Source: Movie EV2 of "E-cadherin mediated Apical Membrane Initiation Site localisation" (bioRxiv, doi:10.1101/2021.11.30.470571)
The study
The authors grow mouse embryonic stem cells in 3D in Matrigel, a model of how an initially solid group of cells polarises and forms a lumen. They test what cell division, cell-cell adhesion and extracellular matrix contribute to where apical proteins gather.

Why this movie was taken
It follows an apical polarity protein live, in cells that can divide and in cells whose division is blocked. A stable line expresses mCherry-PAR-6B, the only marker; it is shown in inverted greyscale, so darker means more signal. Four panels, left to right: A, control, and B, mitomycin C (pre-treated for two hours to block division), both small groups; C, control, and D, mitomycin C, both larger groups. Spinning disk confocal, 2 µm z-steps, a stack every 30 min. Printed clocks are hours after seeding in Matrigel: 6 to 18 h in A and B, 9 to 19 h in C and D. Scale bar 10 µm.

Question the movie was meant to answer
Where is PAR-6B in the cells over time, and does its distribution differ with and without cell division?

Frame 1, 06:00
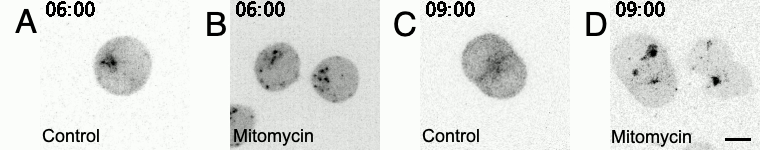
Mouse embryonic stem cells in Matrigel sit inside a laminin-rich matrix like the one around the early epiblast, where a solid group polarises and opens a central lumen. PAR-6B is an adaptor that works with aPKC, Cdc42 and PAR-3 to specify apical membrane. In MDCK cysts, apical vesicles are tethered at the cleavage site between the first two daughters (PMC4822036), but adhesion and integrin signalling from the matrix, which embryonic stem cells need in order to orient (PMC3991392), could supply the same positional cue. Mitomycin C crosslinks DNA and so blocks division, testing whether cells can localise PAR-6B without a new cleavage site.

At 6 h, the control cell appears single and already asymmetric: much of its PAR-6B is diffuse in the cytoplasm, but a clump of puncta lies off-centre, inside the cell rather than along its surface. This could be a pericentrosomal or recycling-endosome pool, though nothing here marks those organelles. The separate mitomycin-treated cells also hold puncta, some near the periphery. In one of them most puncta already lie on the side facing its neighbour across a clear gap, so this bias exists before any visible contact; in the other they lie away from that side. At 9 h, the control group looks like a doublet with PAR-6B modestly enriched around the overlap between its cells, while the larger treated groups carry several compact foci, the biggest about 4 µm across. No lumen is evident. Foci that large may be mCherry accumulating in lysosomes or aggregates rather than working polarity complexes.

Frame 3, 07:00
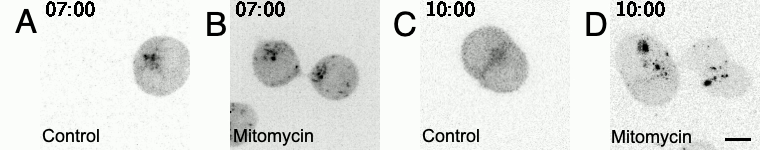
Unattached cells keep PAR-6B as a mobile but cohesive internal pool, while the control doublet holds it at its contact. In the single control cell, puncta rearrange within an hour yet stay clustered beside a paler region, probably the nucleus. That fits vesicles gathered by microtubule motors near the centrosome, and makes static aggregates less likely. The whole cell shifts in the gel without dividing.

The two mitomycin-treated cells now taper toward each other, although a gap remains. One has its main cluster on the facing side; the other keeps its cluster elsewhere, with a small focus near its tip. They may be starting to sense or touch one another, but PAR-6B is not yet jointly oriented.

In the control doublet, a diffuse band persists along the interface, consistent with early recruitment to the cell-cell contact. The larger treated groups redistribute their foci, some near apparent contacts, without settling on one shared site. No lumen is visible.

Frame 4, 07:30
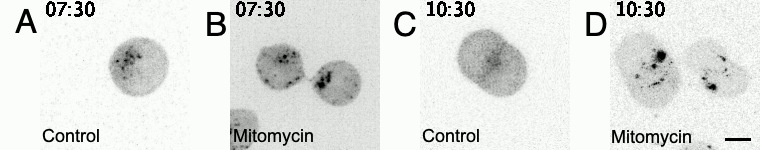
The control cell's internal PAR-6B pool is loosening: the compact clump has separated into discrete puncta, some closer to the surface, though nearly all remain on the same side of the cell. I called this pool cohesive, which now looks too strong. Vesicles dispersing along microtubules would fit, as would a change in which organelles lie in the imaged plane. A small ring-shaped structure hints at PAR-6B on the membrane of a larger endosome or lysosome.

The mitomycin-treated pair now appears joined by a fine process across the former gap. The cells may be making first contact through protrusions, although a leftover cytokinetic bridge cannot be excluded. One cell keeps its main cluster on the facing side; its partner still does not, so any contact has not yet aligned both cells.

In the control doublet, PAR-6B remains centrally enriched but as a more diffuse patch. The larger treated groups again rearrange their foci, with one large focus and a scatter of smaller ones, without one shared site or a lumen.

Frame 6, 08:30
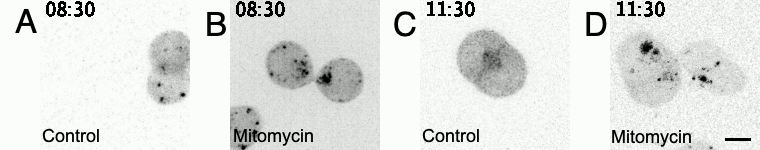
The control cell has divided, and its daughters already hold PAR-6B at their new contact. At 08:00 it was still one round cell, but its puncta had split into a larger group and a smaller one on opposite sides, as expected if endosomes partition around spindle poles in mitosis. Half an hour later two smaller cells share a diffuse band with a focus in it, and one daughter holds most of the bright puncta that can be seen, away from the contact; part of the pair lies outside the view, so its partner's share is uncertain. The band may be PAR-6B recruited to the midbody or the new junction, or simply overlapping cytoplasm.

The mitomycin-treated cells lose their fine connection at 08:00, then touch at a point by 08:30. Over the same hour the lagging cell's puncta scatter, and then about half of them gather opposite its partner's cluster. A contact that comes and goes looks more like probing protrusions than a standing cytokinetic bridge, although a thread could leave the focal plane. Contact could orient this cell's PAR-6B traffic, but its partner's pool was biased toward it before they touched.

The control doublet's central patch becomes more compact and granular. In the larger treated groups, some foci lie near where the groups meet, but the largest stays away. No lumen is evident.

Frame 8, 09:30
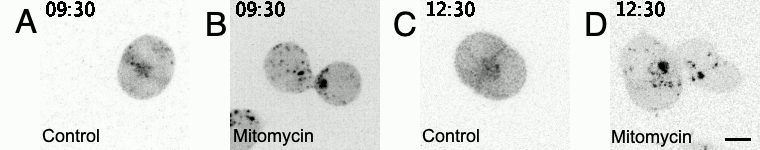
The newly divided control cells are compacting against each other and gathering PAR-6B between them. Their two-lobed outline has smoothed into one within half an hour, as cadherin adhesion spreading the contact would produce, although rotation of the pair could exaggerate this. Puncta first remained in separate clusters, including one deep in a daughter, then converged on a central patch between two paler regions, probably the nuclei. This delay suggests that inherited vesicles are transported to the contact after division; a midbody could be guiding them, but is not marked.

The mitomycin-treated pair's contact is tenuous: a gap reappears at 09:00, then narrows again. One cell keeps a compact cluster facing its partner throughout. The other's brighter puncta leaned toward the contact at 09:00 even while the gap was open, and by 09:30 many are scattered again, apart from a dense focus on the facing side. Their alignment is therefore loose and does not simply follow the contact.

The older control doublet maintains PAR-6B midway along its contact. In the larger treated group, the biggest focus, previously peripheral, has moved steadily inward to join smaller puncta near the centre, so PAR-6B can centralise with division blocked. No lumen is evident.

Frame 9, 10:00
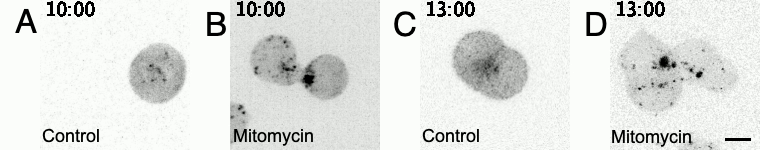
The mitomycin-treated pair is tightening its contact, but only one of the two cells has clearly focused its PAR-6B there. That cell holds a compact cluster right where the two touch. Its partner splits its puncta between a group opposite the contact and others along its far side, with less than half in the facing part of the cell, no more than half an hour earlier. A touch has therefore not yet captured the partner's vesicle pool, perhaps because adhesion is still weak or because its vesicles are following a centrosome that has not turned. An older cytokinetic bridge remains an alternative origin for the contact.

The larger treated groups now abut more broadly, and small puncta string between their two main foci, spanning the region where they meet. This could be PAR-6B traffic converging on a new contact, although the biggest focus barely moves.

The newly divided control pair keeps PAR-6B central, but its patch has broken into separate puncta. Its rounder, smaller outline suggests the pair has turned so that we look onto the contact, so this need not mean PAR-6B is dispersing. The older control doublet retains its diffuse, granular patch mid-contact. No lumen is evident.

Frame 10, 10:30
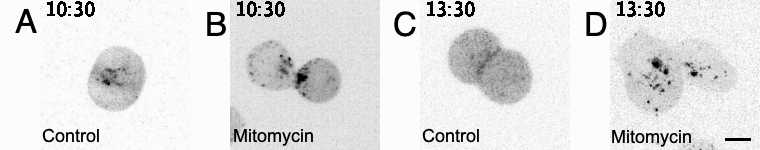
The older control doublet appears to be entering mitosis, and its central PAR-6B patch disperses as it does so. Both cells round up, their shared outline lengthens by about a sixth, the notch between them deepens, and the paler nuclear regions give way to even cytoplasm. Only a thin line of PAR-6B remains along an interface that was already seen edge-on, so a turn in the gel does not explain the change. In MDCK cells an apical vesicle cargo likewise scatters through the cytosol at metaphase (PMC13553070). The vesicular pool therefore seems to be released with the cell cycle, while a smaller junctional pool may stay.

PAR-6B in the newly divided control pair now forms a band between the two daughters, densest in a cluster toward one end and flanked by two paler regions, probably nuclei. The patch that broke apart at 10:00 has re-formed while the pair shifted and lengthened, supporting a turn in the gel rather than loss of PAR-6B from the contact.

The mitomycin-treated pair strengthens its alignment: well over half of the lagging cell's puncta now lie toward the contact, and its partner's cluster spreads along the facing side. Contact-directed capture thus looks more persistent, without division.

In the larger treated groups, the string of puncta between the main foci has thinned, leaving a separate cluster on each side. This weakens my suggestion of traffic converging on one new contact. No lumen is evident.

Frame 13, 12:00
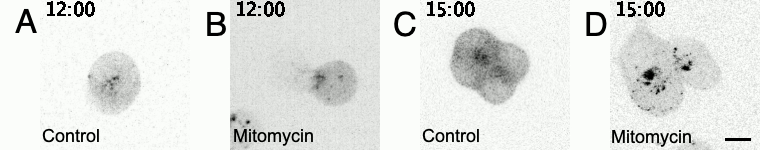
The older control doublet has divided into what looks like four cells, and the PAR-6B that dispersed beforehand has regrouped inside the new cluster. Within half an hour both cells gave way to four lobes, so they divided nearly in step. Compact foci reappeared first in the interior of one half. The lobes then drew together, as spreading adhesion would produce. PAR-6B now forms two granular patches in the interior, perhaps one per daughter pair. This fits midbody or new-contact recruitment, but no single shared apical site has formed yet.

The younger control pair keeps its puncta central, though they spread, condense and spread again. It also becomes dimmer and apparently smaller by 12:00, so part of this change is lost focus.

In the mitomycin-treated pair, one cell's PAR-6B first condensed at the contact, with fine streaks fanning toward its partner, possibly vesicles on microtubules. The partner then faded and the cluster weakened. A third treated cell nearby and the control pair dim over the same period, so the fading is most likely a drop in focus rather than the partner's death or loss of PAR-6B.

In the larger treated groups, the smaller group's puncta gather toward its neighbour, while the biggest focus wanders near and back. No lumen is evident.

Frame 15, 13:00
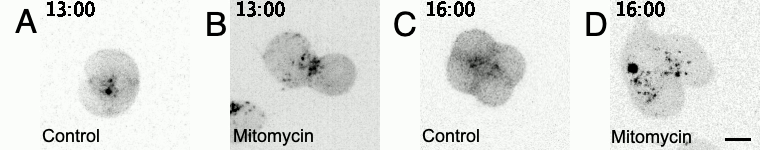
The mitomycin-treated pair now concentrates PAR-6B in both cells where they meet, the clearest sign so far that cells can focus it at a contact without a recent division. The partner returned within half an hour, rounded and intact, so its fading was loss of focus, not death. Puncta pack both sides of the narrow contact and persist there, leaving one cell's remaining cytoplasm almost clear while its partner keeps a few elsewhere. Adhesion-directed vesicle capture fits, although an older bridge remains possible.

In the four-lobed control cluster, the two interior patches extend toward each other into a nearly continuous granular band. The daughter pairs may be combining their sites into one shared apical domain. The younger control pair's PAR-6B looks condensed at its centre, partly because its focus has recovered, then loosens around one dense focus.

In the larger treated groups, small puncta spread around the junction while the biggest focus moves to the outer edge. That weakens my 09:30 case for centralisation; this focus may be a lysosome or aggregate. No lumen is evident.

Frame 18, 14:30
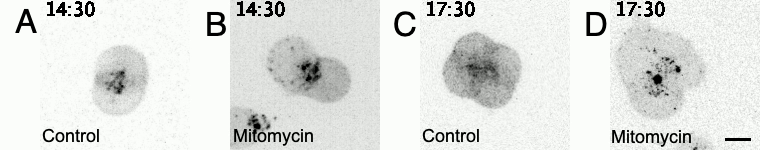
The non-dividing pair is now compacting around the PAR-6B it had already gathered at its contact. Its narrow waist broadens by about a third over 90 minutes into a wide interface, as strengthening cadherin adhesion would produce, although some rotation could contribute. PAR-6B thus focused before the contact widened, so extensive adhesion is not needed first. The puncta straddle the interface, but without a membrane marker their share in each cell cannot be told.

A third treated cell, with no partner in view, also gathers its puncta into a dense internal cluster by 13:30-14:30. It is cut off by the edge of the field, so it could touch a cell outside it, but it cautions that clustering by itself may not need a contact; contact may instead decide where the cluster lies.

The four-lobed control cluster's PAR-6B first separated again into two diffuse patches, then joined into one central band as the lobes' clefts became shallower. The daughter pairs are probably consolidating a shared apical site. The younger control pair keeps its puncta around its interface, only rearranging them.

In the larger treated groups, the outline rounds up while the biggest focus returns inward within half an hour and stays there. Smaller puncta also draw closer, restoring some evidence for division-independent centralisation, though that focus may still be a lysosome. No lumen is evident.

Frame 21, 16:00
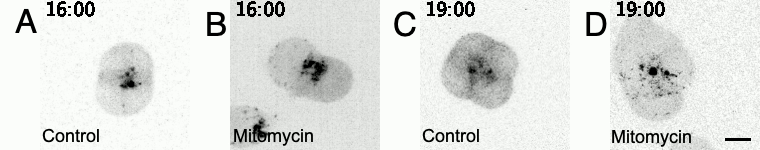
Both two-cell pairs are now maintaining PAR-6B at their interface, with or without division. In the control pair, puncta split into a group in each daughter, then rejoined around the contact within half an hour and condensed into a dense focus just to one side. Each daughter probably keeps its own vesicle pool tethered there, and the focus could be clustered or fused endosomes rather than inserted apical membrane. The non-dividing pair holds its cluster while the scattered puncta in one cell thin out, consistent with continued capture from the cytoplasm.

The four-lobed control cluster's band broke into two patches again, which drew closer by 19 h. My claim of consolidation at 14:30 was premature: its shared site is still unstable.

The larger treated groups keep compacting into a smoother outline. Their biggest focus stays central, and small puncta briefly line what looks like a cell boundary before spreading, so PAR-6B centralises without division, but more loosely than in the control cluster. No lumen is evident.

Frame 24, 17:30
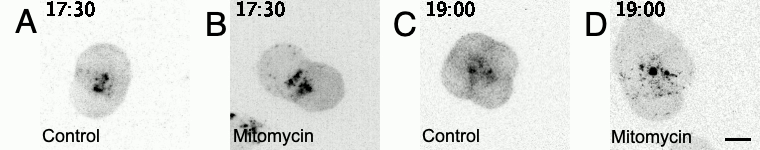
Both two-cell pairs keep PAR-6B at their centre while reorganising it into clusters that may sit on opposite sides of the contact. In the control pair, the dense focus opens within half an hour into a ring of puncta, then an arc, and finally two main clusters joined by smaller puncta. Because it came apart so readily, it was probably a crowd of vesicles, which weakens my 16:00 idea of fused endosomes. The ring could be vesicles around a centrosome or the rim of an early apical patch, but its paler middle is too brief to call a lumen.

In the non-dividing pair, the single cluster separates, spreads, then resolves into two groups flanking the interface. Both cells therefore probably hold PAR-6B there. Contact could orient both cells' vesicle pools without a new division, although an older bridge remains possible.

The larger groups' recordings have ended, so they add nothing new.

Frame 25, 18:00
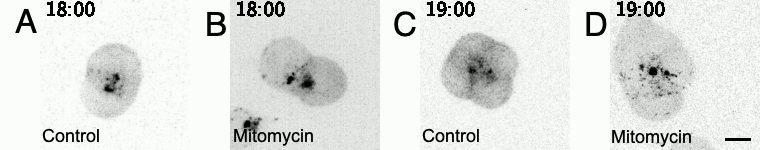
The non-dividing pair keeps PAR-6B at its contact and sorts it into two more distinct clusters, one on either side of the interface, with small puncta between them. The larger cluster is compact and the far cytoplasm of both cells is almost clear, which supports my 17:30 view that both cells hold a pool there. Vesicles carried toward the contact and tethered by adhesion would explain this, although an older cytokinetic bridge is still possible.

The control pair adds no new information: its picture is the 17:30 one repeated and shifted as a whole, down to the fine cytoplasmic texture. Its last real state is therefore 17:30, and it cannot show that its PAR-6B has stabilised.

At their last independent images, PAR-6B lies centrally in both two-cell pairs, so a new division seems unnecessary for its gathering at a contact. Neither pair shows a lumen. That fits the timing in other work, where embryonic stem cells in Matrigel show central aPKC puncta at 24 h and a lumen only at 36-48 h (PMC3991392). The movie therefore captures apical-site assembly, probably still largely vesicular, rather than lumen opening.

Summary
PAR-6B works with aPKC and Cdc42 to specify apical membrane. Here it appears as mobile puncta, probably vesicles, plus a diffuse pool, and both come to lie where cells meet. At 06:00 the single control cell already holds an off-centre internal cluster. It divides by 08:30, its daughters gather puncta between them by 09:30-10:30, and they keep rearranging them there to 17:30; the 18:00 image repeats 17:30. In the non-dividing pair, one cell's puncta face its neighbour from 06:00, before visible contact. The other cell's shift toward the contact later and unevenly, clearly by 10:30 and 13:00, and the pair compacts around them by 14:30. By 18:00 its clusters flank the interface.

On the later clock, the control doublet keeps PAR-6B at its contact until 13:00. At 13:30 its cells round up and the patch disperses, as on entry to mitosis; four lobes are present by 14:00, and PAR-6B regroups into interior patches that join into a band at 17:30, are distinct at 18:30 and draw closer by 19:00. The larger treated groups merge, and their scattered foci become roughly central by 17:30. Adhesion probably positions PAR-6B traffic; recent division may supply another cue. No lumen is evident, as expected before 36-48 h (PMC3991392).

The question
The movie answers this partly. PAR-6B begins inside cells (06:00) and ends centrally, at or near cell contacts, with division (10:30 and 17:30 in the small control; 17:30 in the larger) and without it (10:30, 14:30 and 18:00 in the treated pair). New division therefore seems unnecessary for gathering. This differs from MDCK doublets formed by aggregation, where apical cargo is not delivered to the contact (PMC13553070). The distributions are not identical: larger treated groups show coarser, more scattered foci and centralise loosely (17:30 and 19:00), whereas the larger control is more diffuse and granular.

With one example per condition, no membrane or midbody marker, and cells of unknown earlier history, the movie cannot show whether that difference comes from blocked division, nor separate adhesion from matrix cues. A third treated cell, cut off by the field edge, clusters its puncta by 13:30 with no partner in view, so contact may place the cluster rather than create it.

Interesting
1. PAR-6B concentrates at a narrow contact (10:30) before the treated pair compacts (14:30), and one cell's pool faces its partner before they touch (06:00). Small adhesions may suffice to orient traffic, or a polarised cell may reach out from its PAR-6B side. Confidence is moderate: rotation alters apparent contact width. An older bridge is possible, but the study's brightfield movie shows separate treated cells reaching each other by protrusions. Test: image tagged E-cadherin with PAR-6B in pairs made from separately labelled cells, with and without cadherin blocking.

2. The larger control loses its PAR-6B patch as its cells round up (13:30), and rebuilds two patches that join (17:30) and separate (18:30). Apical vesicles may be released in mitosis and regathered, with daughter pairs merging their sites reversibly. Confidence is moderate for dispersal and low for merging, because rotation or focal shifts could mimic it. Test: faster full-volume imaging with DNA, membrane, midbody and podocalyxin markers, tracking lineage.

3. Large, dense foci persist in the larger treated groups (19:00), the biggest staying about 4 µm across throughout. They could be enlarged endosomes, lysosomal mCherry or a drug-stress effect. Confidence in their persistence is high, but in their identity low; the small control also has dense puncta. Test: co-label Rab11 and LAMP1, stain endogenous PAR-6B, and block division by another method.

